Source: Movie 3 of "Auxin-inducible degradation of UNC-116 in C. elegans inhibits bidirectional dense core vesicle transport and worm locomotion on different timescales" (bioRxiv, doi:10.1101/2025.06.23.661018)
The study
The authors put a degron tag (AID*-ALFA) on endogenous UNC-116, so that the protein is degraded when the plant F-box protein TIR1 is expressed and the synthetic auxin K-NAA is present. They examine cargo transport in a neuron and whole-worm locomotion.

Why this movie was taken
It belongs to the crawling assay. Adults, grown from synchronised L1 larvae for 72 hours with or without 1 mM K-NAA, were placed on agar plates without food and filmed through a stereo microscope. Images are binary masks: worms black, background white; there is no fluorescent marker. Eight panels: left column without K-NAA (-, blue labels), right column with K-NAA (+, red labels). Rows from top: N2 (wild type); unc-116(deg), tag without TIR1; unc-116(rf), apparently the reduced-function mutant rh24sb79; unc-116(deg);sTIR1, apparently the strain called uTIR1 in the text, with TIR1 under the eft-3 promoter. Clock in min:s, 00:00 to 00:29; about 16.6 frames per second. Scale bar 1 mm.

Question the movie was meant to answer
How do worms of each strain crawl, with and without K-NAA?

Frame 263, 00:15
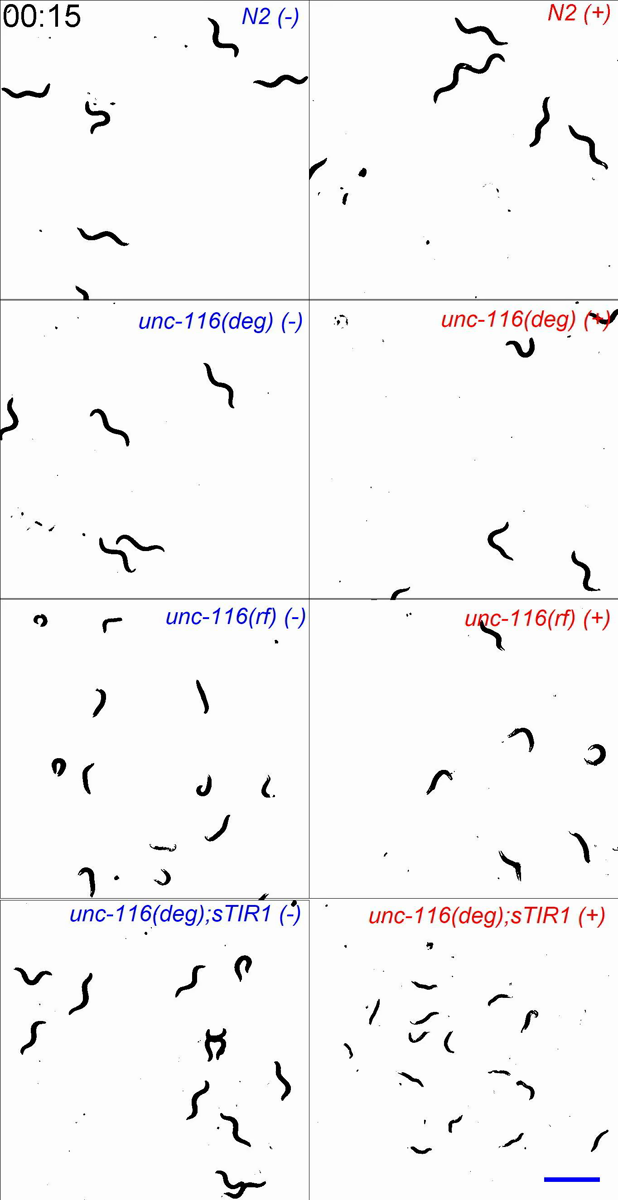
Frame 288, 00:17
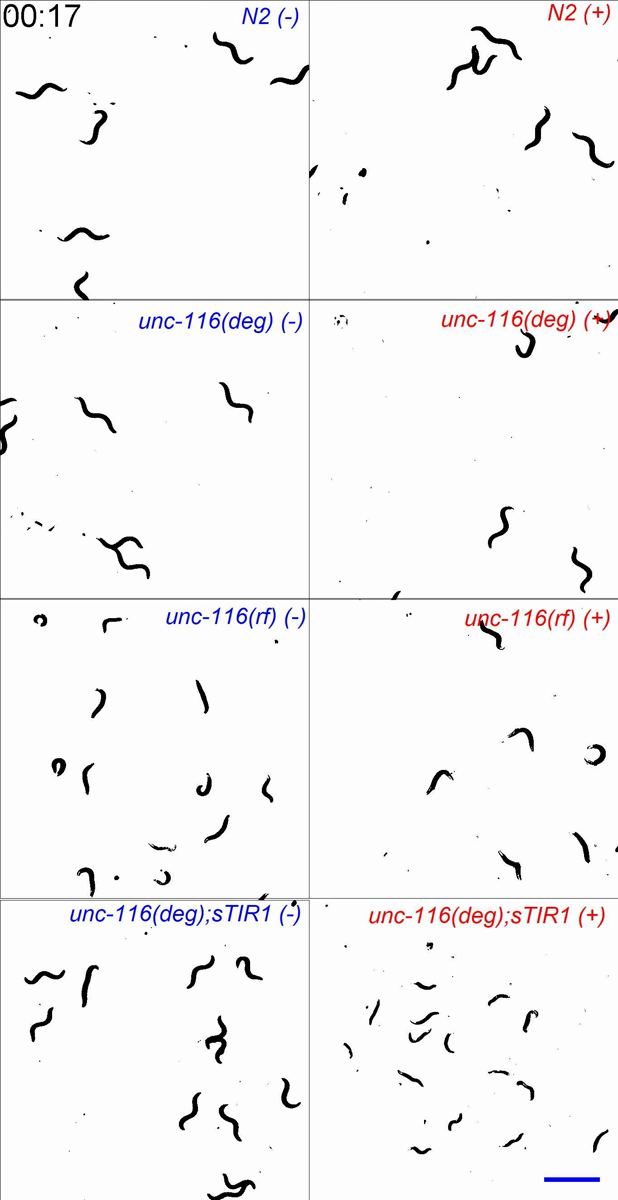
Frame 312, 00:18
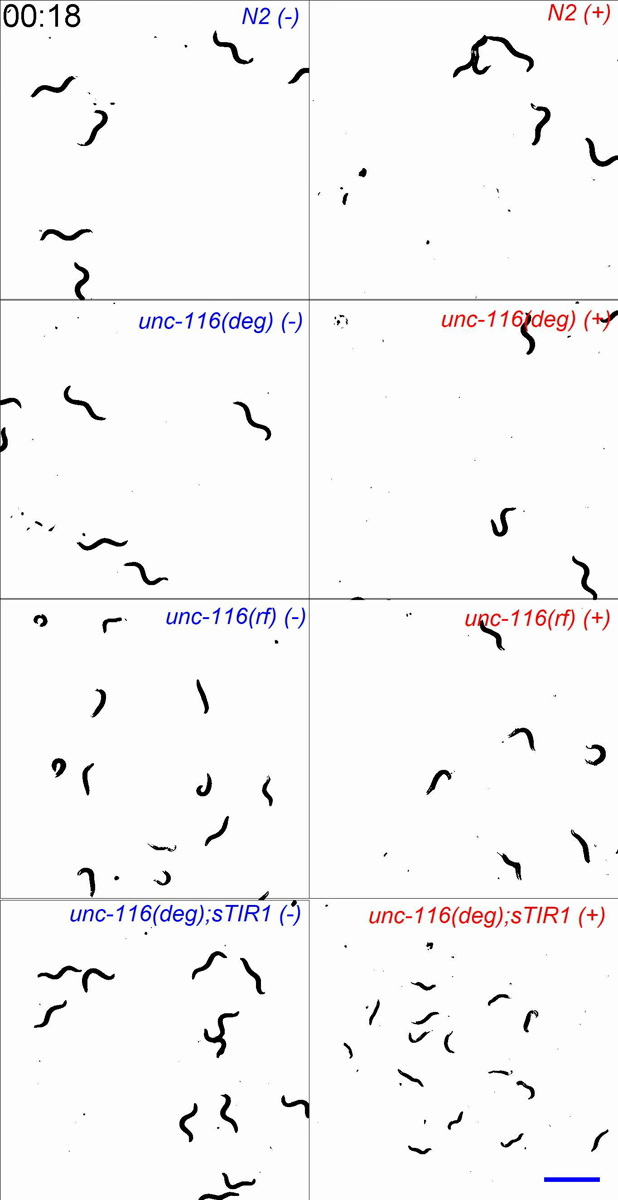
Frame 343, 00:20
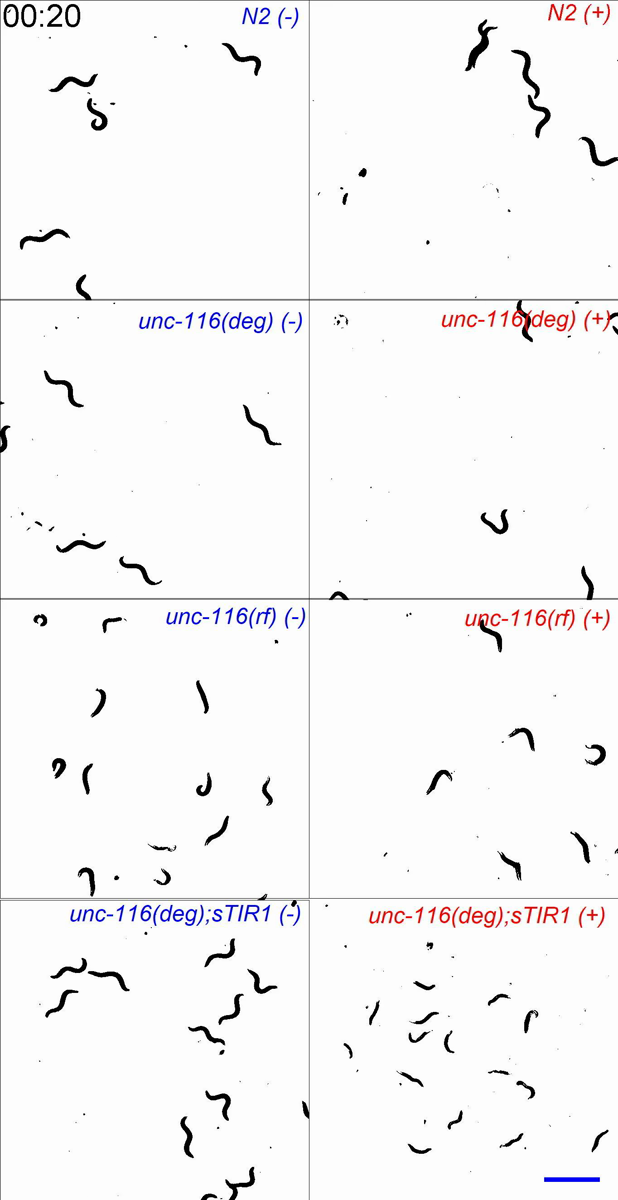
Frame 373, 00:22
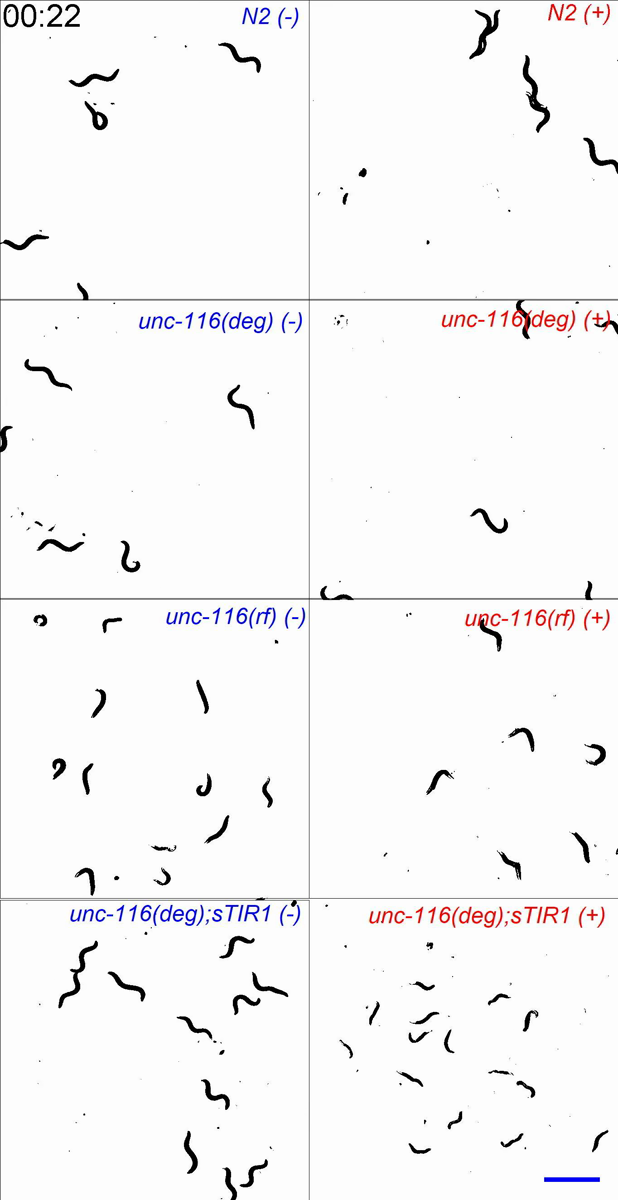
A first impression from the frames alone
An immobile mutant may be running a very slow bend rhythm rather than none. Seen: the lower end is hooked to one side for about 15 s. It swings to the other side around frames 271-300, holds an S until about frame 385, then returns toward the first side as a C with a curled tip by 457-500. That is roughly one out-and-back alternation in about 13 s, against about 2 s for a healthy cycle. Inference: the dorsal-ventral alternation may survive but be slowed several-fold, with failed relay to the next segment. That differs from lost rhythm or weak muscle. One cycle cannot prove periodicity.

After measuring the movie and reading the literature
Crippled kinesin worm bends slowly, without proven rhythm
One of nine nearly immobile worms with weakened kinesin-1 swung one end to the other side and back once in about 10-13 seconds, but one swing is no proof of a rhythm, and a test for slow travelling bends found none in 27 immobile worms.

The question was whether a nearly immobile unc-116(rf) worm has lost its bending rhythm or runs it very slowly. The test that the second idea most needs, repeated cycles, cannot be run in a 30 s movie. The test that could be run, ordered travel of bends along the body, came out negative: 0 of 27 immobile worms passed, against 4 of 10 control tracks. The test is strict, missing 6 controls, mostly reversing ones, and it cannot see lags beyond 8 s.

The movement itself is real, in 1 of 9 untreated rf worms. The lower end is bent to one side until about frame 265, is on the other side by about 331, stays until about 391 and returns by 441-471. Out-and-back takes about 10-13 s. Frames are not repeated. Healthy worms cycle at about 0.5 Hz, so the first reader's figure of about 2 s is right.

One swing is not a rhythm. Random drift fitted to this trace gives at least two side changes in 31% of simulations; that null is lenient because the swing itself was used to fit it. Most other rf worms hold one posture with small movement at one end. In Movie 2, 5 of 14 labelled rf worms reach counts of 0.5-1.0 bend in 30 s, against more than 50 in wild type; the one followed closely made a single slow change. The 'hooked' period also contained faster tip swings, although tip drop-out contaminates that signal.

Relay is unsettled. The main bend moved about a fifth of a body length in about 6 s, then stalled, so relay was not wholly absent in this worm; the lag test found no ordered travel. By eye, degron+TIR1 worms 32 and 38 also show bends drifting along the body, not confirmed by that test.

A preserved normal-speed head rhythm was hinted at by spectra in 5 worms, but two further tests did not support it.

The most economical reading is sporadic residual bending in a severely uncoordinated animal. Seen: the swing. Untested: its cause and which end is the head. The paper reports bends per second and speed only, near zero for this mutant; its supplement has no waveform analysis. The nearest known case is the ablated 'kinker' worm, which bends without propagation. What is left as new is one swing in one kinesin-1 mutant, so interest is low.

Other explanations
1. A true rhythm slowed several-fold (about 10%). For: this swing; diagonal bands in degron worms 32 and 38. Against: one cycle, and the travelling-bend test is negative in all 27, including these three. That test is strict: it also misses 6 of 10 controls, mostly ones that reverse, covers only the middle 44% of the body and limits lags to 8 s, so a very slow or brief wave could escape it.

2. Head rhythm near normal pace with an unresponsive body, as in 'kinkers' (about 10%). For: end-only spectral peaks at 0.45-0.63 Hz in 5 worms, visible in rf worm 0. Against: not supported by the pixel tip test or autocorrelation.

3. Failed relay to the next segment, as proposed by the reader. Not settled: the main bend shifted about 0.2 body length in this one worm and stalled, so relay was not wholly absent, but the lag test found no ordered travel.

4. Threshold or compression artefact (under 5% for the slow swing): the posture change is directly visible and static label frames are stable. It does contaminate the fast tip signal.

5. Weak muscle: cannot be separated with masks.

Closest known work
Nearest: PMC5780044 (opened, passages): after premotor interneuron ablation the head oscillates, the oscillation does not propagate, and body bends are disorganised ('kinkers'); some ablations give slow, shallow propagating bends. Same: immobile worms that still bend. Differs: cause is ablation, not kinesin-1 loss. Left as new: only a single slow swing in one kinesin-1 mutant.

PMC11423817 (opened, passages): same allele, bend frequency and crawling 'extremely low'; no waveform analysis in the passages read.

PMC13070256 (opened, passages): published version of the source, same measures.

PMC5780042 (opened, passages): head and tail can oscillate at different frequencies when locally perturbed.

PMC8560089 and PMC7986531: not opened, abstract openings only.

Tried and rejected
Travelling-bend lag test in absolute body coordinates: negative in 0 of 8 rf (-), 0 of 5 rf (+), 0 of 14 degron+TIR1 (+); positive in 2 of 5 N2 and 2 of 5 tagged controls; shuffled positions gave none. It speaks against the slow wave I had favoured more strongly in my first draft.

Normal-speed head rhythm: suggested by spectra, not supported by checks. The AR(1) null in a check is too lenient (it flags tiny mid-body signals); 'nan' entries with p 0.002 in a check are failed peak searches. The autocorrelation test also misses several controls that reverse.

Phase winding: the flagged worm winds -0.98 turn in 30 s, but low-amplitude worms drift as much, so it was not used. Directional power: not discriminating.

rf(-) blob 2 of a check, a ring-shaped worm, was dropped for an unreliable skeleton.

